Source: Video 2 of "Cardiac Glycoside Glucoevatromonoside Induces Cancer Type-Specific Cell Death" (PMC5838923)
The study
The authors treat cultured human cancer cells with GEV, a plant compound from Digitalis lanata expected to act on the Na+/K+-ATPase, and follow the cells by live imaging, electron microscopy, flow cytometry and biochemical assays.

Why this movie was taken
It is the GEV-alone condition in a set of 72 h time-lapse recordings; companion movies show untreated cells, cells given etoposide (a standard apoptosis inducer), and cells given various inhibitors with or without GEV. The cells are A549, a human non-small cell lung cancer line that grows attached to the dish, treated with 50 nM GEV. Single panel, transmitted-light (brightfield-type) images from an IncuCyte incubator microscope; no fluorescent marker or stain. One image every 3 h. The printed clock runs from day 0, 21:00 to day 3, 0:00 (21 to 72 h), so the earliest hours are not in the usable frames; some frames are duplicates. Whether the clock's zero is exactly the moment of GEV addition is not stated. Scale bar 400 µm.

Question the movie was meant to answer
What happens, if anything, to the shape, size, texture, attachment and number of A549 cells over time in GEV?

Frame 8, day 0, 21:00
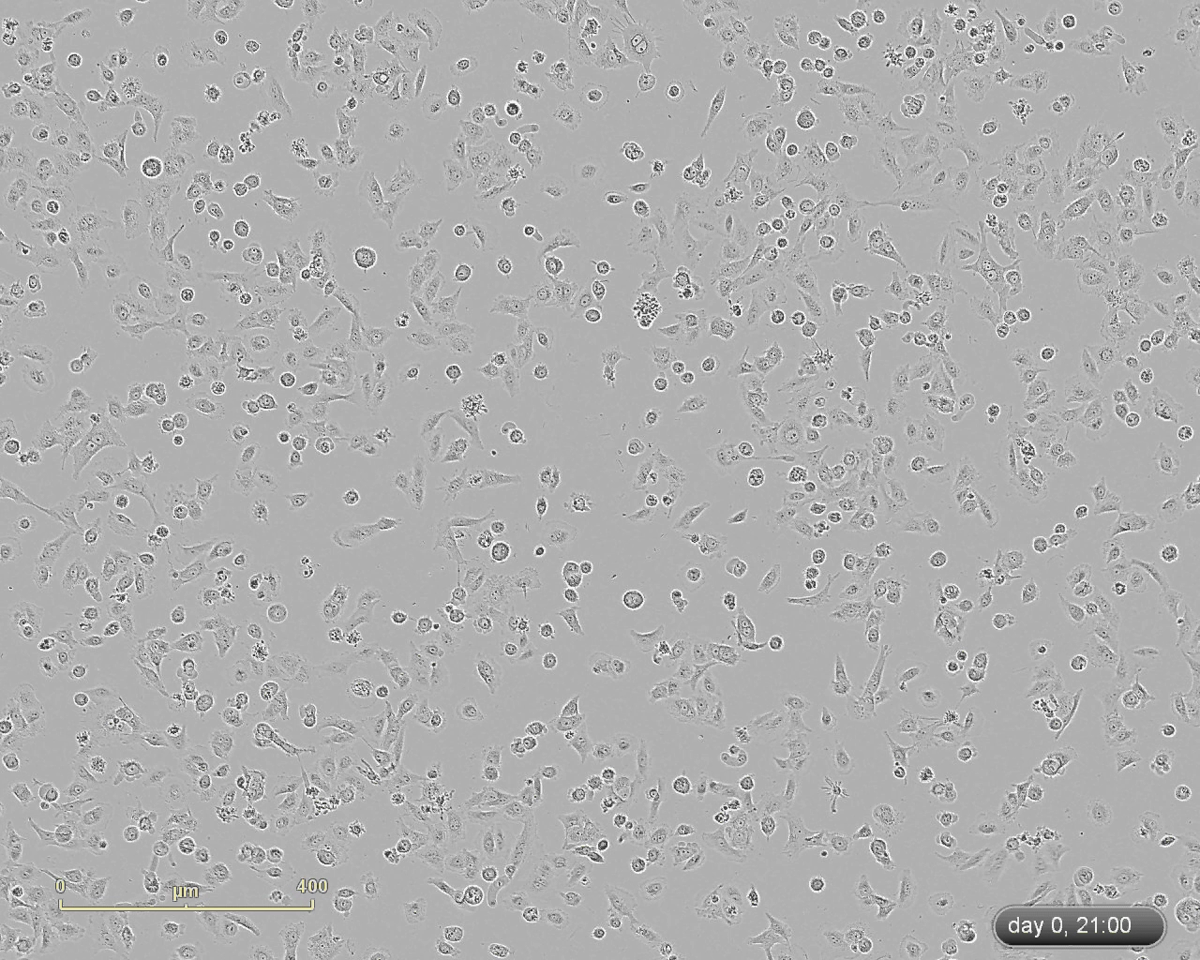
A549 cells are lung carcinoma cells that normally flatten onto the dish, holding on through integrin adhesions and an actin cytoskeleton, and divide until they form a near-continuous sheet. Their Na+/K+-ATPase exports three Na+ and imports two K+ per ATP, which sustains membrane potential, cell volume, Na+-coupled transport and the high internal K+ that protein synthesis needs. Cardiac glycosides are known to lock this pump. If GEV does so here, Na+ should rise and K+ fall, and the recording asks what that does to shape, attachment and survival.

By 21 h the population is already split. Many cells remain attached, spread as polygons or spindles with thin processes, their nuclei and nucleoli visible, so they still hold adhesions and tension. Scattered among them, many cells have rounded into compact, refractile bodies with coarse, granular interiors: about 380 in the field, against about 80 at clock zero, when nearly all cells were flat. Untreated cells have only about 110 such bodies at 21 h and already cover more of the dish, so this rounding goes with GEV rather than with handling or ordinary mitosis. A smaller number have broken into knobbly, blebbed clusters, which suggests dying cells, though shape cannot identify the death pathway. The layer is open, with bare dish between groups.

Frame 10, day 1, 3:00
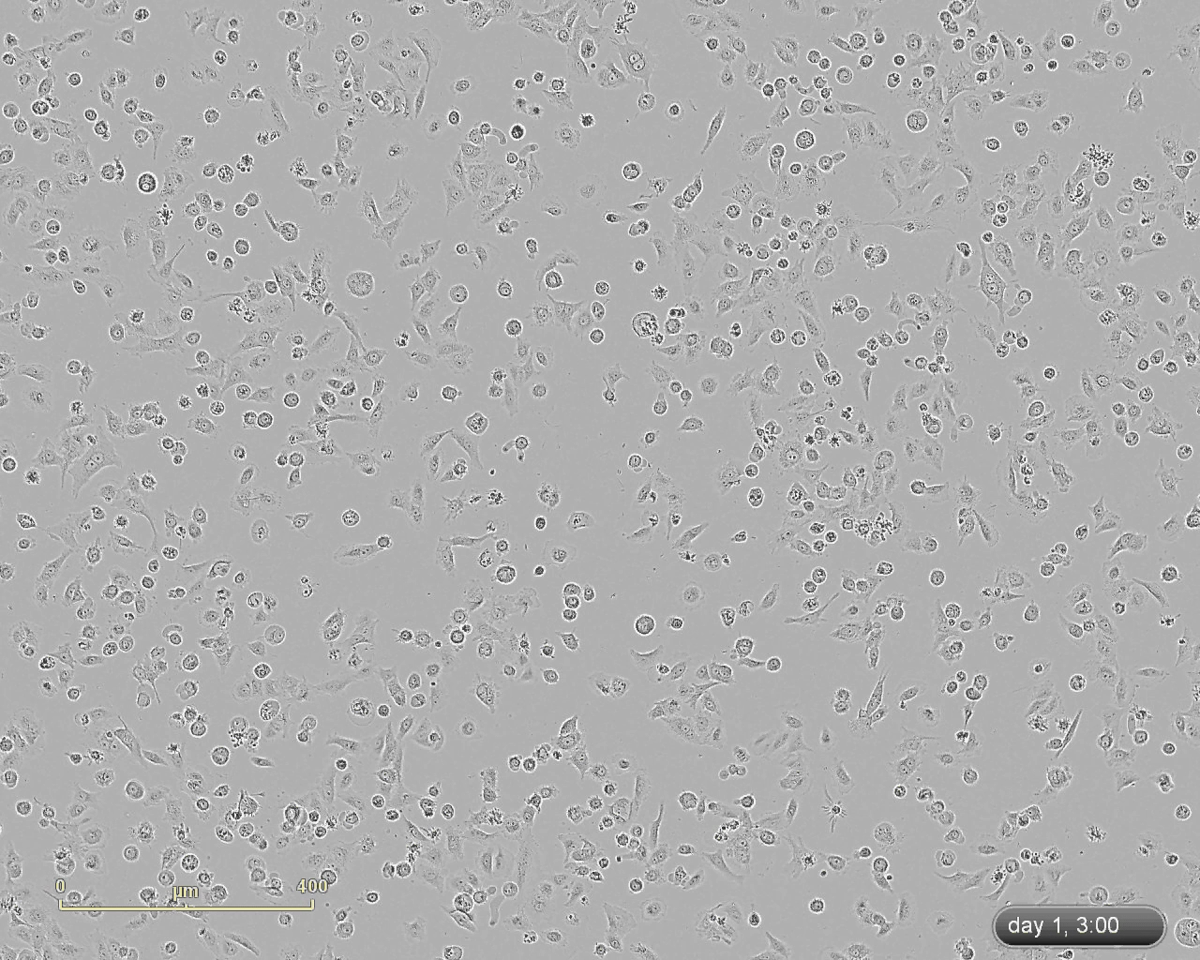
Individual A549 cells are now passing from spread to rounded or blebbed within one or two 3 h imaging intervals, while neighbours stay attached. In the densely populated region, a polygonal clump with at least two nuclei draws in its edges and becomes a compact, coarse-textured ball by 0:00, and it stays drawn in, though lobed, at 3:00. Rounding is not always a commitment: a spindle cell nearby is a tight ball at 0:00 and lies flat again, undivided and with nucleoli visible, by 3:00. Two knobbly clusters present at 21:00 collapse into rounded bodies while new clusters break out elsewhere, so for some cells blebbing is brief, and cells enter it at different times.

Blebbing generally reflects actomyosin pressure pushing weakly anchored membrane outward. ATP need not be short at this stage, since digoxin and ouabain raised both Na+ and ATP in A549 cells within hours (PMC8133365). One large round cell swells slightly and pales but keeps a sharp outline, so water entry is likelier than a burst membrane. Most rounded cells remain on the dish, and many spread cells keep clear nucleoli, so loss is gradual and unsynchronised. Pump blockade could produce this, but ion levels are not visible here.

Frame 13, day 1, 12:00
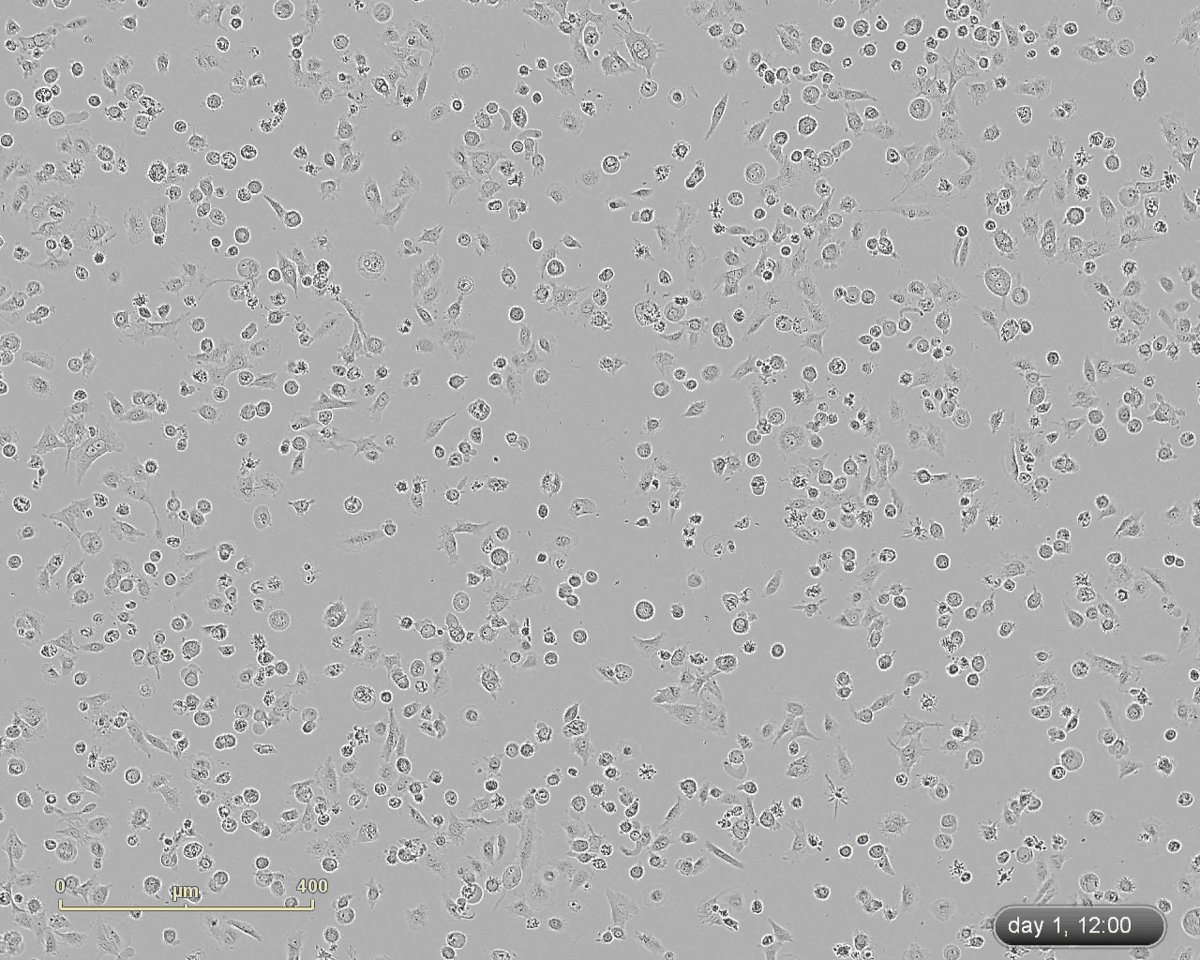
More A549 cells are giving up their spread shape, and one large cell shows that rounding can come before any breakdown of the nucleus. Among the crowded cells, this long spindle, which holds two nuclei, keeps its processes through 9:00, with slight shortening, then by 12:00 has drawn into a smooth oval with one remaining tail. Both nuclei and their nucleoli stay visible, which argues against mitotic rounding, since nucleoli disperse in mitosis. It has probably lost adhesion or cytoskeletal support while its membrane still holds. Falling K+ could contribute: in other human cells, glycoside pump block cuts protein synthesis and depletes short-lived proteins (PMC2788214), though that link is a guess here.

Blebbed clusters seen at 3:00 now diverge: one large cluster packs into a compact round body by 9:00, while another stays knobbly through 12:00, and small knobbly cells appear across the field. Blebbing is thus a passing stage for some cells and a lasting shape for others. Rounded cells mostly stay on the dish, so loss of spreading runs ahead of full detachment. Other cells remain flat with clear nucleoli, and the bare areas do not fill in, so any division is not restoring the layer.

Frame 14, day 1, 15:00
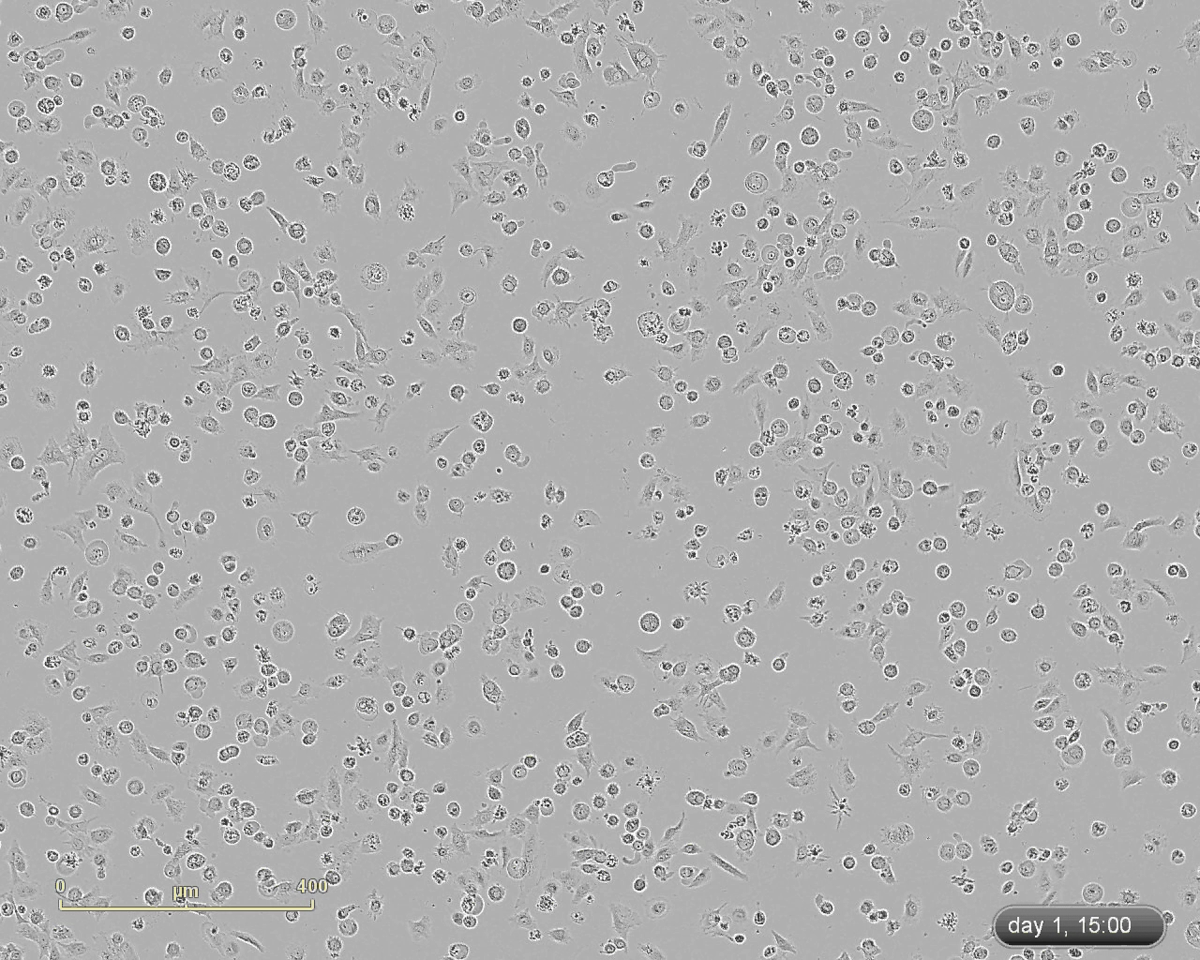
Rounding in A549 cells now continues in at least two ways: some cells round up and keep their internal structure, while others pale and expand. The large cell that left one tail at 12:00 has pulled it in to a stub, and its two nuclei remain distinct. It has therefore lost its last long anchor without visibly rupturing. Elsewhere in the crowded region, a rounded cell widens from about 32 to 35 µm and opens a clear rim around its nucleus, with its outline sharp, which suggests water entry behind an intact membrane. A cell that was still flat at 12:00 behaves differently: it draws into a dense, angular body while a pale lobe of membrane lifts from one side, so swelling can begin as a cell leaves the spread state. Na+ loading after pump blockade could drive both, though failing volume control in any dying cell could look similar.

Two spread neighbours appear to have become knobbly bodies within this interval, so cells are still entering the blebbing stage. Many flat cells persist with visible nucleoli, and most rounded cells stay on the dish, so commitment to death remains unsynchronised and clearance slow.

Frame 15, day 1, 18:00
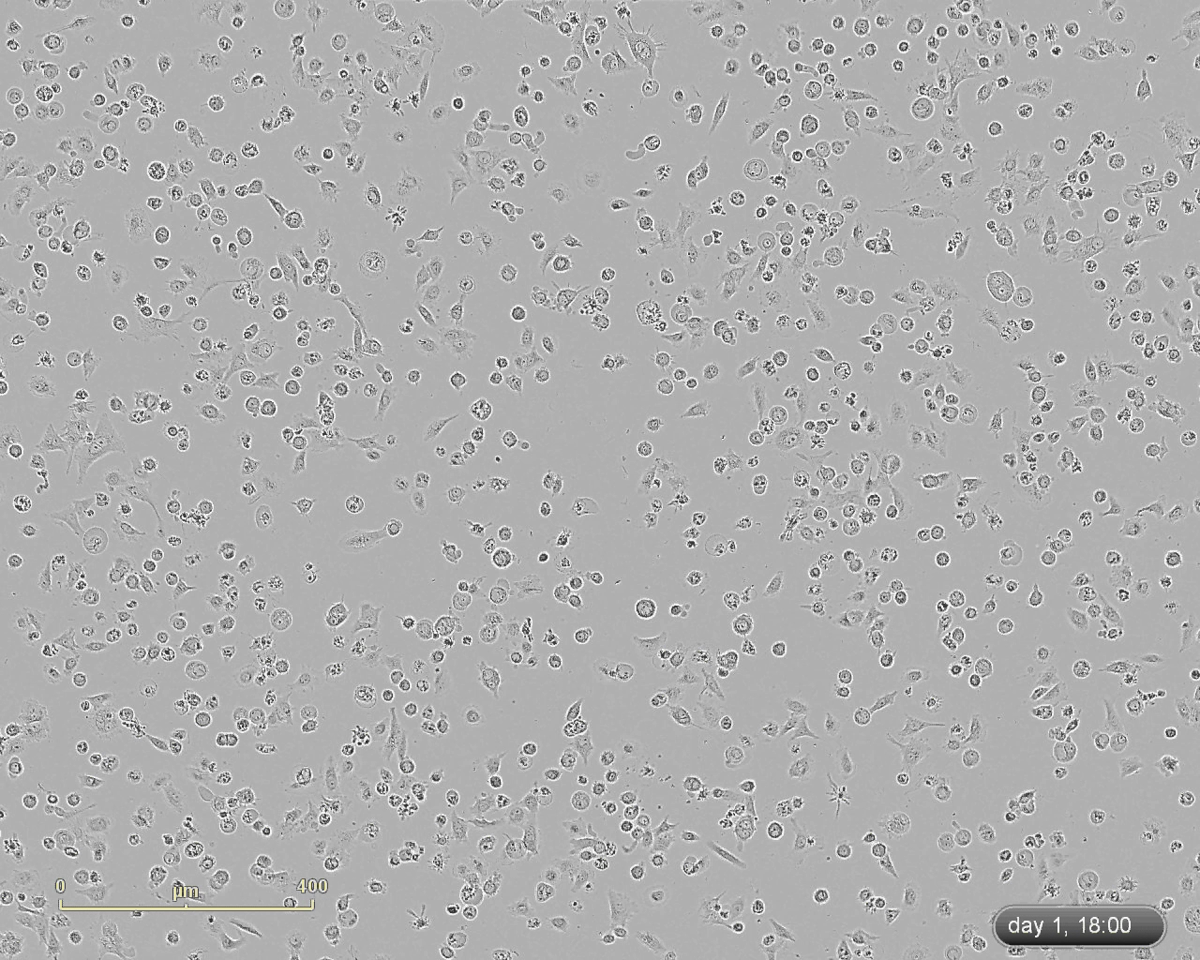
Swelling now goes further in A549 cells of both kinds. In the crowded region, the cell that was flat at 12:00 and raised a pale membrane lobe at 15:00 is now a dense remnant half-wrapped in a wider pale envelope, and the rounded cell with a clear rim has grown to about 38 µm. Membrane is probably lifting away from the cortex as water enters. Sodium loading from pump blockade would favour it, and in other non-rodent cells cardiac glycosides cause swelling with detachment (PMC7498651), but volume failure late in apoptosis could look the same. In contrast, the large cell that lost its tail is now a smooth oval with both nuclei still distinct, so losing anchorage does not lead straight to rupture.

Several knobbly clusters keep their form through this interval, including a spiny one in the open area, so the length of the blebbing stage varies between cells. Spread cells with fine processes and clear nucleoli persist beside dying neighbours, and bare areas stay open. Death therefore continues cell by cell, with little visible clearance.

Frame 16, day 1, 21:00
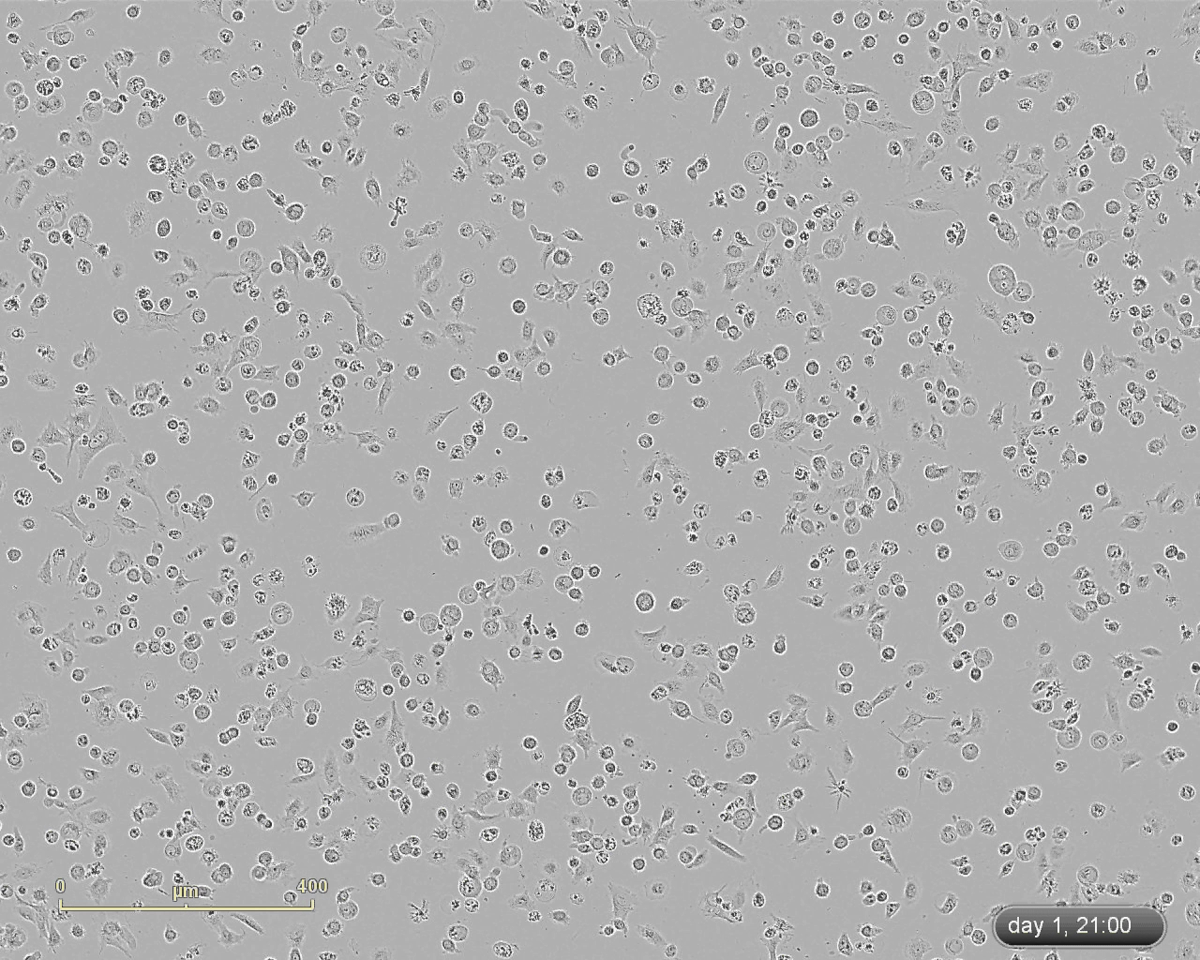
A549 cells are still entering violent membrane remodelling nearly two days in, and they now do so from more than one starting shape. In the crowded region, one cell that was flat at 18:00 appears to have become a spiny, fragmented cluster, and a compact round cell has done the same. Rounding therefore need not be the end of blebbing; some cells probably keep enough ATP and actomyosin tension to bleb after they round. The radial knobbed projections resemble the beaded protrusions of apoptotic monocytes (PMC4490561), but shape alone does not establish apoptosis here.

A different cell, a dense remnant in a pale envelope at 18:00, has filled out into one rounded, pale disc. Its sharp outline and visible central body suggest continued swelling rather than rupture. The large tail-less oval is little changed, both nuclei intact, and a long spindle cell stays anchored, so resistance varies widely between cells. Most remains stay on the dish.

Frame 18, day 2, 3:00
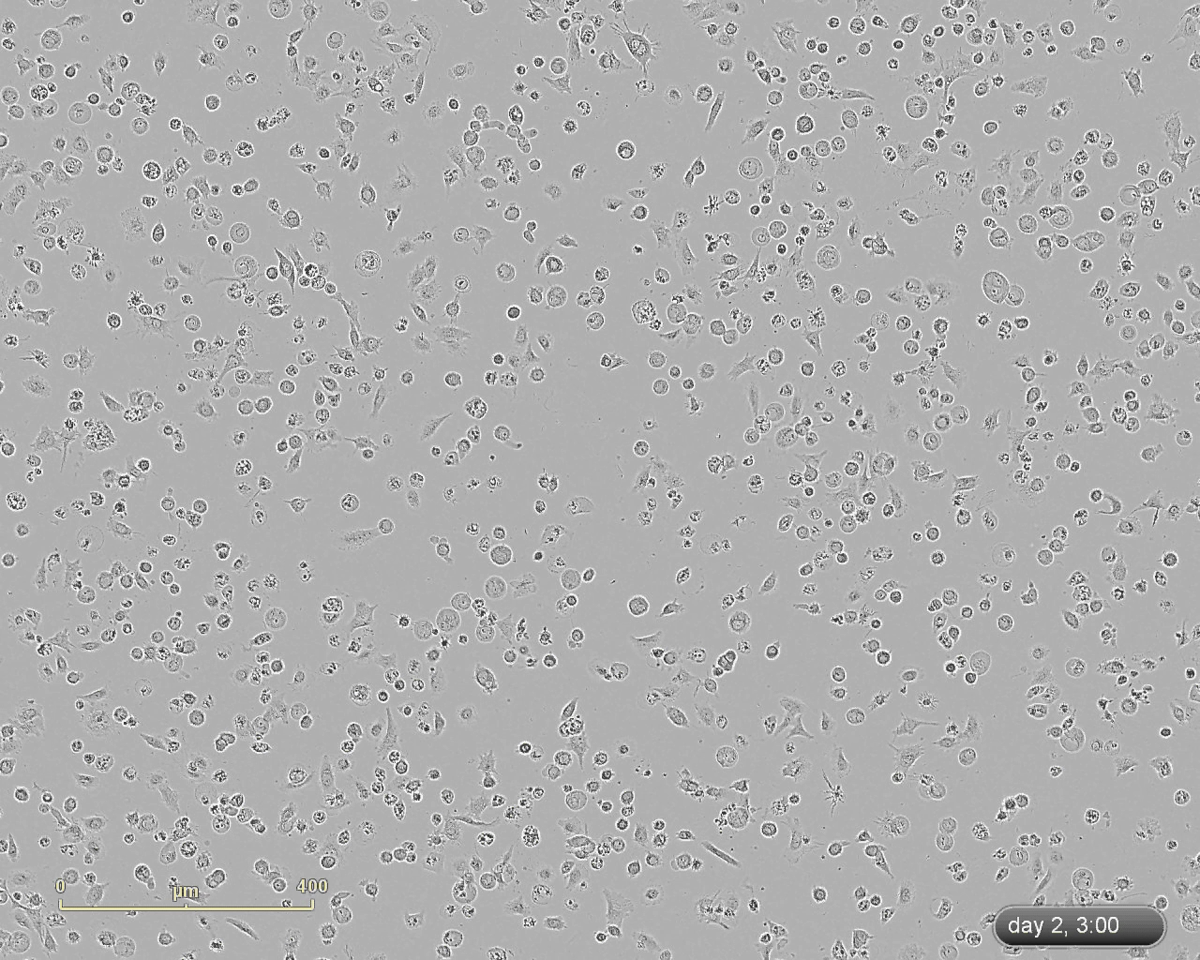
Some GEV-exposed A549 cells that had held out until now are losing their spread shape, so in them long attachment delayed collapse without preventing it. The long spindle that was still anchored at 21:00 is by 0:00 a small knobbly body among faint strands, probably retraction fibres left where adhesions held as the cell body contracted. A large polygonal cell turned into a coarse blebbed cluster by 0:00. Two other flat cells curled or folded, suggesting that some adhesions fail while tension still pulls on the rest. Blebbing also subsides in places: two neighbours fragmented at 0:00 are smooth-edged, granular ovals at 3:00.

Another flat cell, also with two nuclei, rounds into a smooth oval with nuclear detail preserved, repeating the gentler route; the large two-nucleated oval remains intact. The pale, swollen disc has ruptured: by 0:00 only a small dense remnant sits in a faint envelope, probably because soluble contents escaped and the rest condensed. Some spread cells persist, and bare dish remains uncovered.

